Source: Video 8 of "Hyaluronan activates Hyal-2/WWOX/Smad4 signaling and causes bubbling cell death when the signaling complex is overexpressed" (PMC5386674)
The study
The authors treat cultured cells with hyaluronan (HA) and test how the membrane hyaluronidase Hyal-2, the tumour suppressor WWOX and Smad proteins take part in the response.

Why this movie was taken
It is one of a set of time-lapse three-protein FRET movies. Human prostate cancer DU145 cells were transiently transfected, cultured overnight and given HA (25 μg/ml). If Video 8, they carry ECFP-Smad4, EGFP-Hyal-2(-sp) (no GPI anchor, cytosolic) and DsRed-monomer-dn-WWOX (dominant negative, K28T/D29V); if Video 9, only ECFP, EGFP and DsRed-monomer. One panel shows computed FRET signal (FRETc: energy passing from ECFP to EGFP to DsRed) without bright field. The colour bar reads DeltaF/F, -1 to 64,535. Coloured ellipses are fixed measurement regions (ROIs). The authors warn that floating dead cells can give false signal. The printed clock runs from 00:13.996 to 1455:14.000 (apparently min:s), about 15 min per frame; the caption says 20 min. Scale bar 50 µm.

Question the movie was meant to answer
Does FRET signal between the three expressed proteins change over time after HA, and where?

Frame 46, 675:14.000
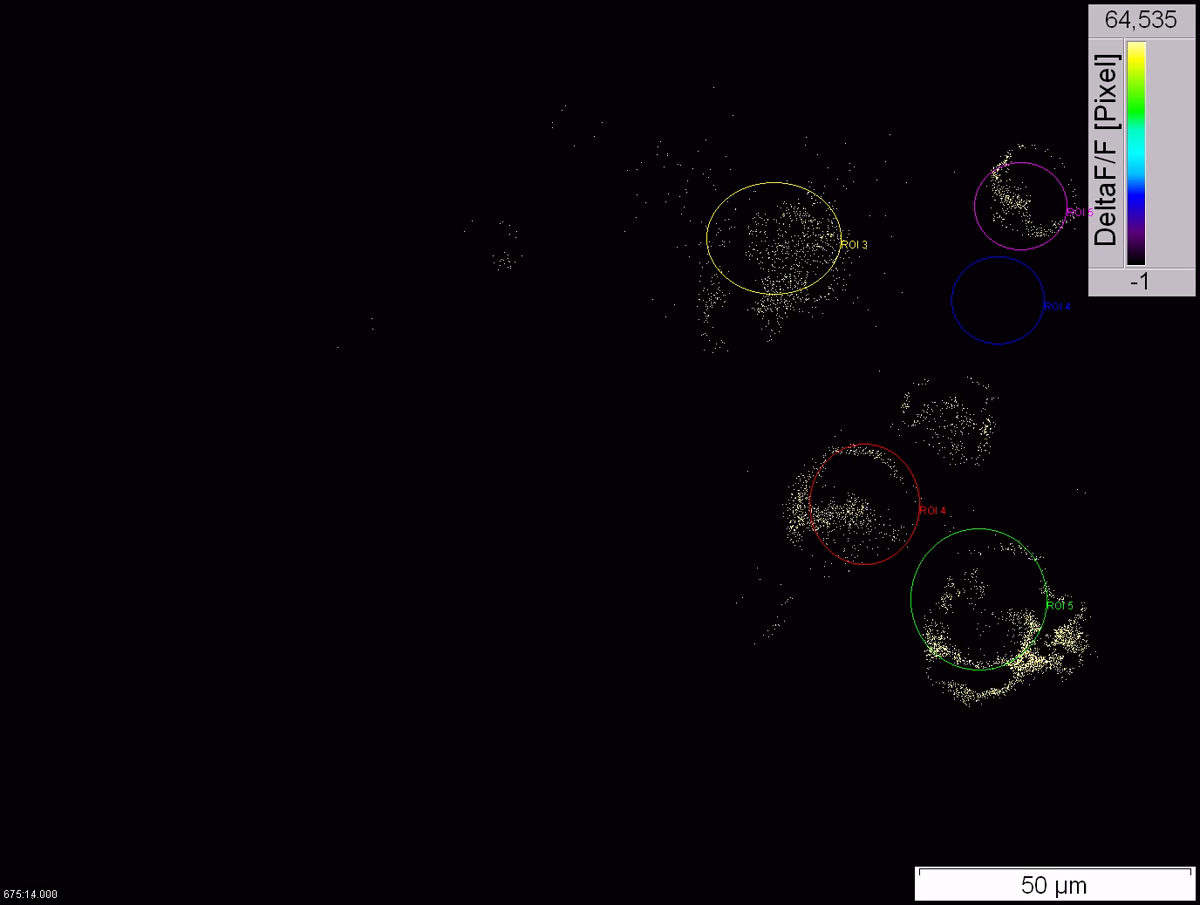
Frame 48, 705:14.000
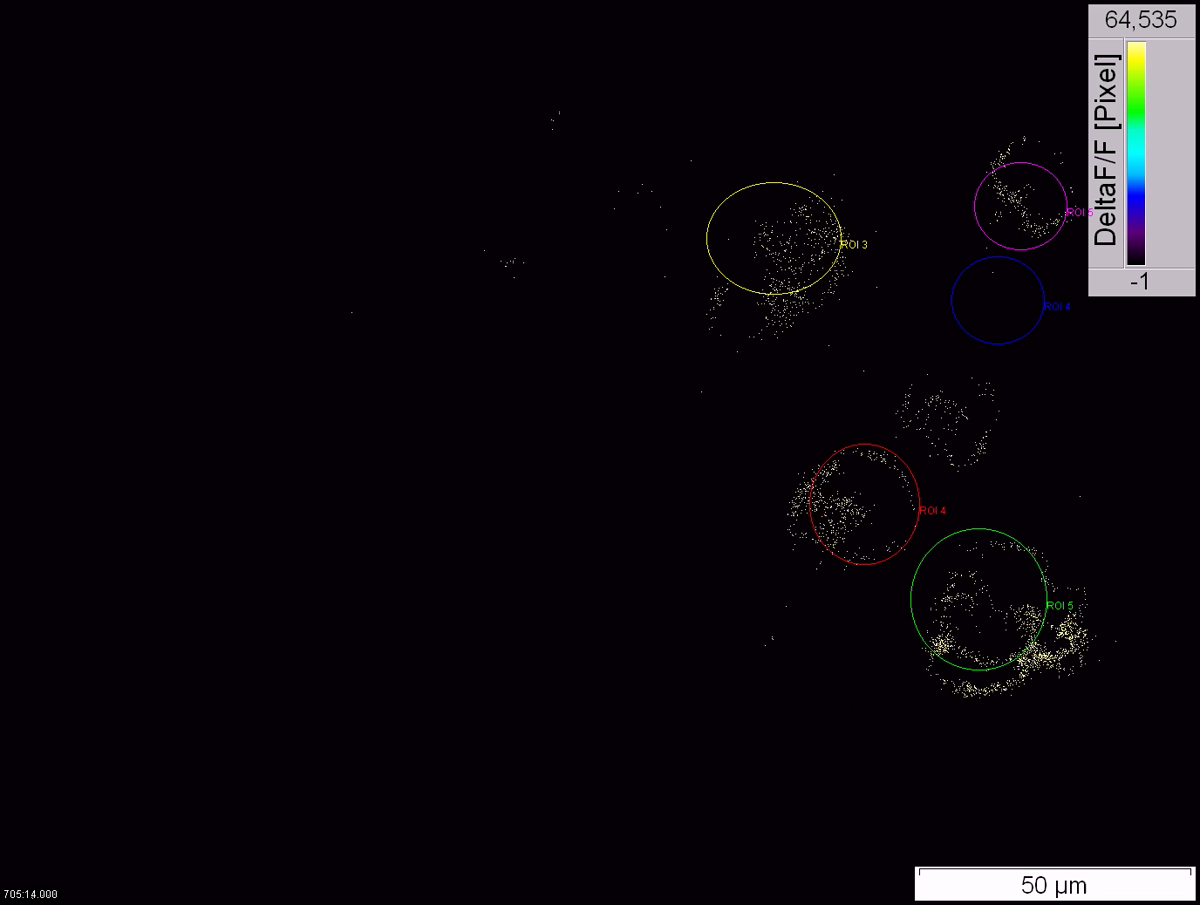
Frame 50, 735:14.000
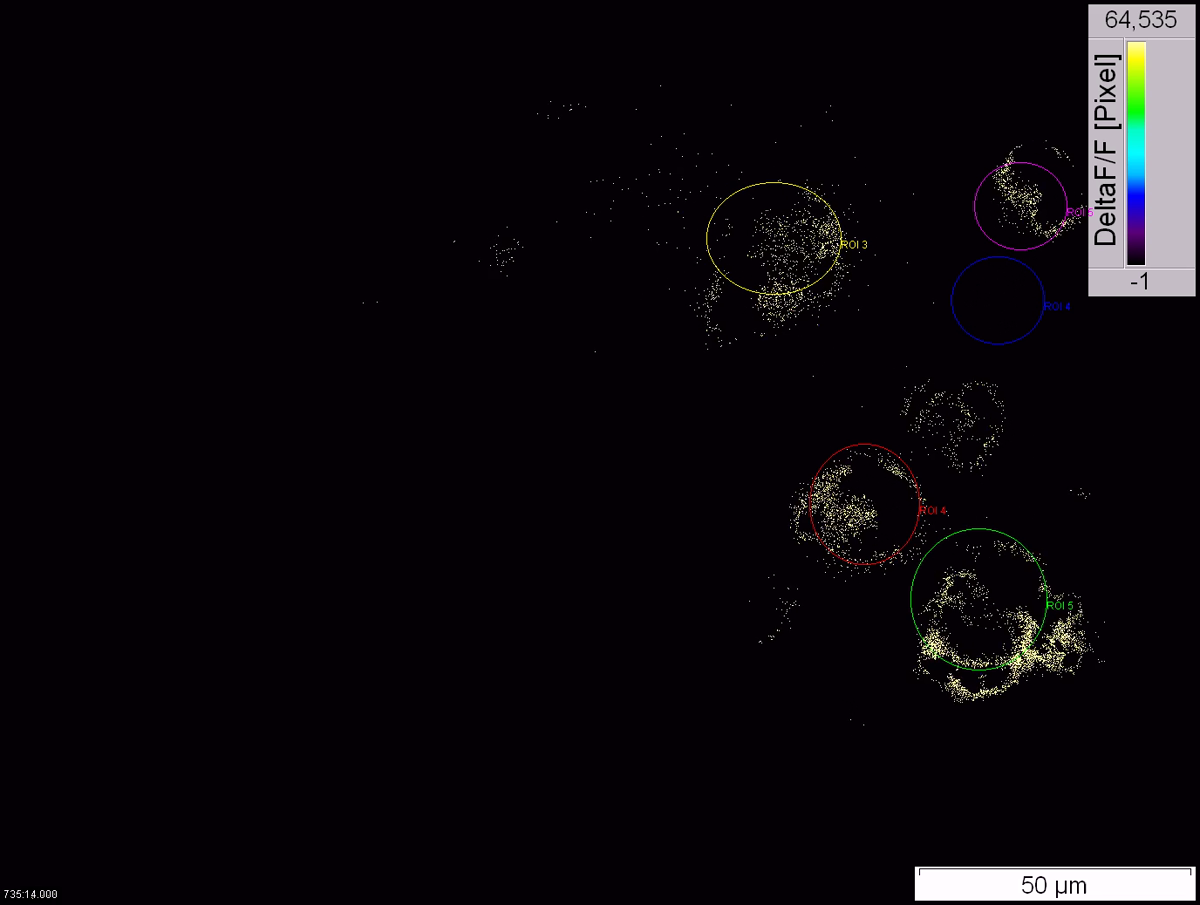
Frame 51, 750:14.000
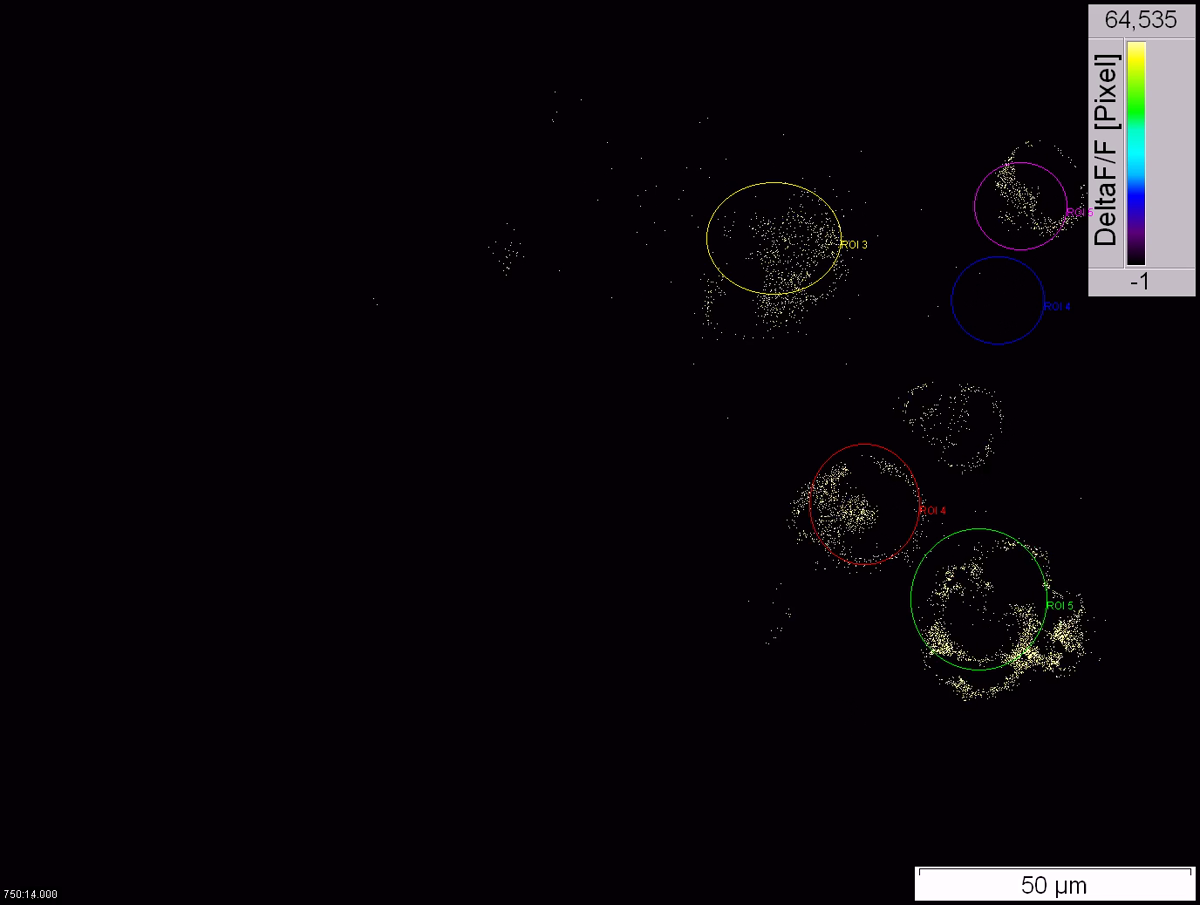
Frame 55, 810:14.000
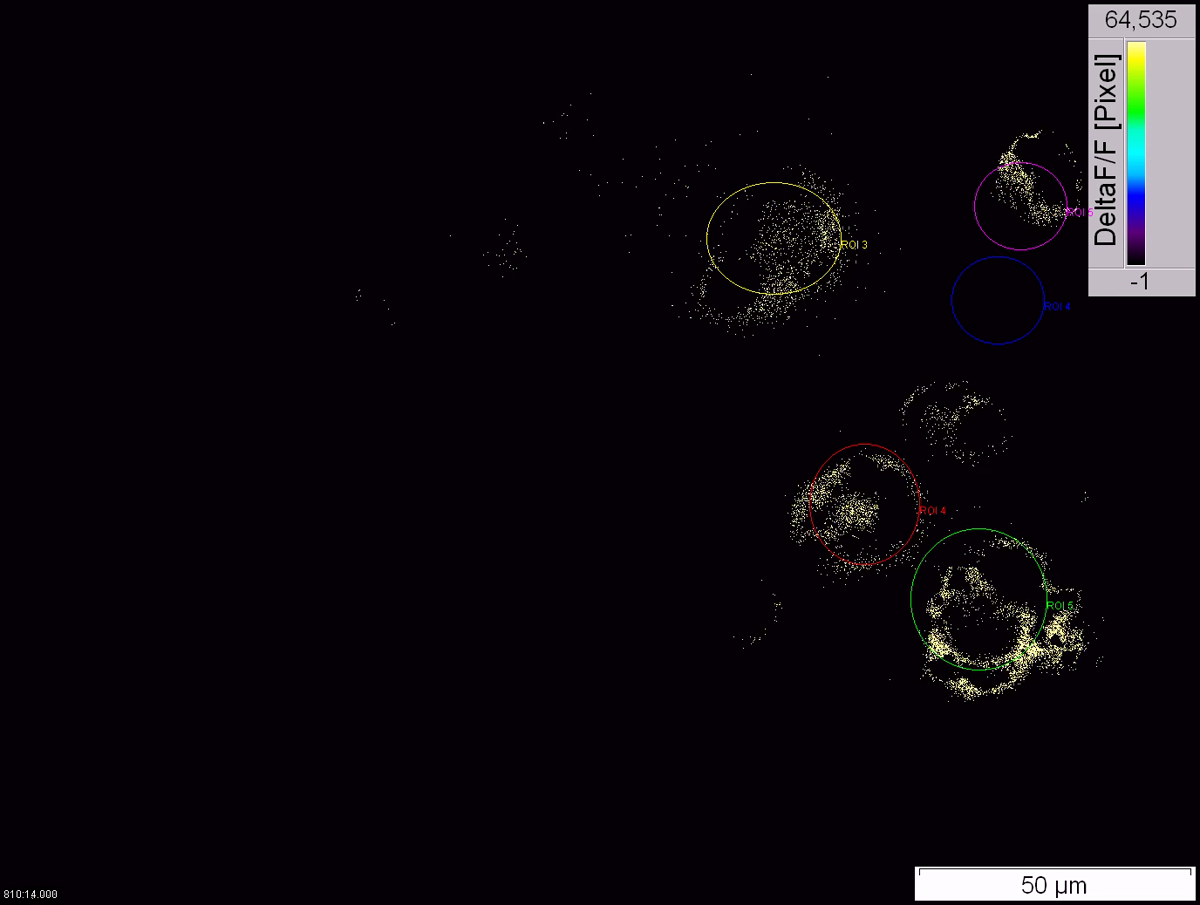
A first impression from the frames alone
The partition between two signal-poor compartments is lost between 945 and 960 min and they become one space. Seen: a bridge of FRETc divides an upper empty area about 10-14 µm across from a lower one from about 675 to 945 min. It is gone at 960 min. It does not re-form at 975 or 1005 min, when the outer bands of the same cell rebound, so the loss is local and not part of the shared swings. Inference: two vacuoles or bubbles fused, cytoplasm between a nucleus and a vacuole retracted, or overlapping cells slid apart. From other work, WWOX-linked death can involve bubbling, so fusing bubbles in a presumed negative control would matter.

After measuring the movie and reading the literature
Divider between two dark areas moves, not lost
In the one cell concerned, the faint band of signal between two dark areas does not vanish at 960 minutes: it gets sparser and shifts about 2–4 micrometres, and is still detectable as a band in all five frames from 960 to 1020 minutes.

First, what could not be tested: this condition has no bright-field or single-fluorophore movie, so the identity of the two dark areas and the cause of any change are unknown. Everything rests on one cell in one movie.

The claim was that a bridge of FRETc between an upper and a lower dark area in the ROI 5 cell disappears between 945 and 960 min, so that the two become one space.

Part of it is in the pixels. A fixed patch on the bridge drops from 78 dot pixels at 945 min to 19 at 960 min and stays low at 1005-1020 min, while the rest of the cell recovers. The change is local, as the first reader said.

But the band has moved. Its median position shifts from 46 px (855-885 min) to 51 px (900-945 min), 62 px (960-990 min) and 69 px (1050-1080 min) along the axis joining the areas, and the upper edge of the upper dark area shifts the same way while the cell's bottom rim shows no lasting trend (34). The kymograph shows one sloping band (19). Testing each frame against uniform scatter, dots are concentrated in a narrow band in 5 of 5 frames from 960 to 1020 min (0 of 500 random draws as high in each), with dots in both halves of its width (37). The same test finds the undisputed earlier band. The upper area grows only from about 8 to 9-10 µm (18). If the reader meant the lower rim, it is plainly intact (2, 8).

Some results go against me. My first test, the widest dot-free passage between the areas (18), proved weak, because scattered dots of equal number block the passage about as well (34). So a continuous wall is not shown, only a sparse band. Frame 70 has a 2.5 µm gap, and the band is marginal in frames 71 and 72, then clearer in 73 and 75 (13, 37). A later or brief opening is not excluded.

The best account is a sparse strip of labelled material, displaced 2-4 µm and rendered as thresholded dots that look broken in a dim frame. A local focus change or an overlying cell could produce it.

Figure 7F, which this movie most likely feeds, plots only mean ROI signal (7, 26). The supplement captions and the passages read mention no merging compartments (6, 24, 31, 36). The nearest opened paper, PMC4480731, describes one bubble per cell, not fusion (30). None of 5 other movies shows a merger in sampled frames (15-17, 27, 28, 38).

Verdict: an ordinary local shift misread as loss of a partition; fusion is not supported.

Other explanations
1) Fusion of two vacuoles or bubbles at 945-960 min. For: the fixed patch loses most dots (8). Against: band in 5 of 5 following frames (37), and the upper void keeps its outline and near its size (18). About 3%.
2) Dim frame or display threshold alone. For: 960 min is dim. Against: the old position stays empty when the cell rebounds (8) and the band median moves (34). About 4%.
3) Focus or local tilt change. For: upper edge and band move together while the bottom rim does not (34), which a local z change could also give. Against: the bottom rim stays sharp. Not testable here; about 8%.
4) An overlying or neighbouring cell slides and presses on the labelled cell. Fits the joint movement of upper edge and band; a mechanism within the best explanation, untested.
5) Later opening of the strip from about 1035 min. Frames 70-72 are weak (37), but frames 73 and 75 show a band again. Not the claim as made; unresolved.

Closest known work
PMC4480731 (passages opened) is nearest to the proposed meaning: UV/cold-shock bubbling death, each cell forms and releases one nuclear bubble. Same: WWOX-linked bubbles in time-lapse. Different: trigger; no fusion of two compartments in the passages read.
PMC5386674 (source, passages opened): one bubble per cell with wild-type WWOX; no partition.
PMC5864757 (passages opened): review of tri-molecular FRET including the HA experiment; single bubble; no merging compartments in the passages read.
Search results seen but not opened: PMC3118192 and PMC4329815 (vacuolation, methuosis), PMC11542918 (giant single vacuole). These are leads only.
Left as new: nothing; a local shift of a strip in one cell.

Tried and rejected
Fixed-patch counting alone (8) seemed to support loss; the band leaves the patch (9, 13, 19, 34). The dot-free-passage test (13, 18) first looked decisive, but a scatter null showed it cannot tell a band from scattered dots (34), so I replaced it with the slab test (37). Rigid registration (14) is noisy on sparse dots (jumps to 12 px in ROI 4). Lower-void circle size (18) is unreliable because its centre jumps. First crops cut the top of the cell (1, 2) and were replaced (4). Bright-field check: cannot be run.

